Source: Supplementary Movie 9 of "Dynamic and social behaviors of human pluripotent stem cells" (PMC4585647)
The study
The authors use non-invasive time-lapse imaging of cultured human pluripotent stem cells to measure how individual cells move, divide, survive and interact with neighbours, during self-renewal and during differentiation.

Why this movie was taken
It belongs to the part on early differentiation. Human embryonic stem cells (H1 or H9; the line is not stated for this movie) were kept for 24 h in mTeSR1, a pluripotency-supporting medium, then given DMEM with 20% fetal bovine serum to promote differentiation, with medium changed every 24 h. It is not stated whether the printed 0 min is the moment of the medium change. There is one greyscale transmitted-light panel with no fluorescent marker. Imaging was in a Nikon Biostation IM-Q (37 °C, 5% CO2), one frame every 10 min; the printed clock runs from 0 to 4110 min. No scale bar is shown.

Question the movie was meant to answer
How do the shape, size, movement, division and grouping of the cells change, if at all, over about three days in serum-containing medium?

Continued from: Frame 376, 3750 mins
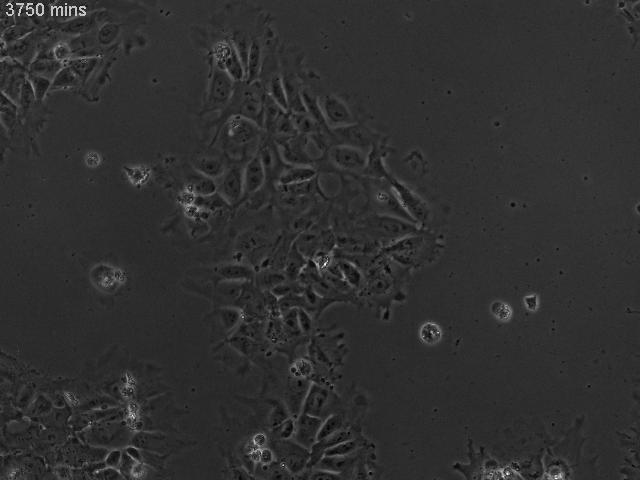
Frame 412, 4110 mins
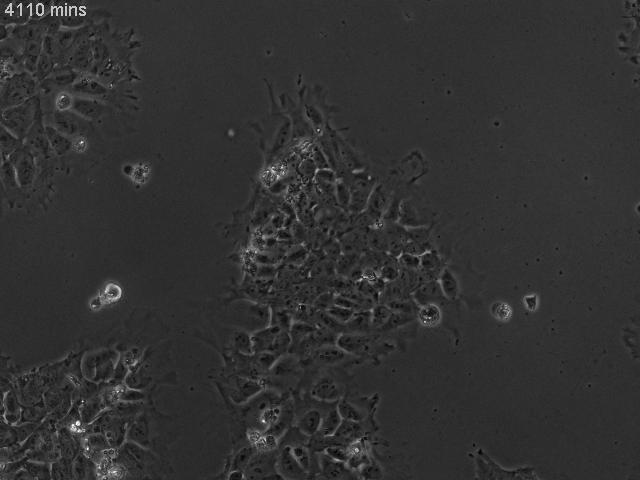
The central sheet now contracts more than it spreads, and this tension first breaks its new link to the sheet below. The bridge narrows to a neck by 3810 min and a gap opens by 3870 min, so I was wrong that its junctions had outlasted traction. Protrusions from both sides close the gap around 3990 to 4050 min, and a broad connection returns by 4110 min.

Meanwhile, the upper and left margins retreat, leaving narrow retracting processes and a shed round body. Cells that were broad become small and crowded, and granular cells ride inward with the rim, so the earlier flattening was partly reversible and a poor measure of differentiation. Actomyosin contraction probably outweighs rim adhesion there, while the right side advances, reaches an isolated round cell and apparently draws it inward by 4110 min.

The left-hand group spreads again, then collapses by 4050 min into bright bodies, with death or mitosis unresolved. The upper-left sheet expands, while the lower-right one advances, then withdraws. No division is clear.

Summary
Human embryonic stem cells here balance protrusion, actomyosin tension, matrix adhesion and cell–cell contact, and the balance changes once abruptly. From 0 to about 1300 min, sparse cells elongate, migrate and exchange partners in branched chains, and many round, divide and rejoin neighbours (from 60 to 90 min onward). Between 1300 and 1320 min, groups draw into smooth-edged islands and weaker clusters retract, while loose bodies vanish. This fits a medium exchange, probably the switch to serum. From about 1440 min, islands regain short rim protrusions, and by 1800 min they are spreading, fusing and recruiting cells as flat sheets, in which cells still divide. Isolated cells often collapse, though some recover. Another probable exchange at 2710 min removes weakly held cells but does not make the sheets contract. The upper-central sheet then nearly doubles in area by 3230 min, joins the sheet below by 3660 min, separates near 3870 min and rejoins by 4110 min. Cohesion persists, yet remains remodelable.

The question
Partly answered. Shape and grouping change clearly: small angular cells (0 min) become spindly and branched (1040 min), then flat, closely apposed sheet cells (1800–4110 min). The upper-central island loses about 40% of its spread area by 1390 min, then roughly triples by 2390 min; this is sheet area, and individual cell areas were not measured. Flattening is variable and partly reversible by 4110 min. Movement shifts from individual crawling to collective spreading, retraction and fusion. Division continues throughout: isolated cells round and split before 1330 min, while sheet cells split with little rounding (about 2480, 2630 and 3730 min). Fewer are recognisable later, but they are easily missed, so a falling rate is unproven. The serum switch is unmarked, there is no matched mTeSR1 control, and no marker reports fate, so neither serum causation nor differentiation is established.

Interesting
First, branched groups become cohesive islands within about 20 min at 1300–1320 min, whereas the 2710 min exchange causes no such contraction. Another low-density movie of the study, whose description names no serum, shows the same change at the matching first exchange. Loss of a plating ROCK inhibitor, if one was used, may explain this better than serum lipids. I am confident of the change, but not of its cause. Compare serum and fresh mTeSR1, each with and without ROCK inhibitor, using myosin and E-cadherin reporters.

Second, a collapsed, granular group flattens at the edge of an arriving sheet (1860–1990 min), whereas many lone cells stay rounded. Contact with a well-anchored sheet may rescue stressed cells, though contact at 3060 min did not produce flattening. Confidence is low to moderate; follow labelled cells with caspase and membrane-integrity reporters, with and without E-cadherin blocking.

Third, the central sheets fuse, part and refuse within about eight hours (3660–4110 min). Junction strength may lie close to the traction load, letting colonies remodel. I am confident of the sequence, less of the mechanism; combine traction-force imaging with tagged E-cadherin and laser cuts across the bridge.

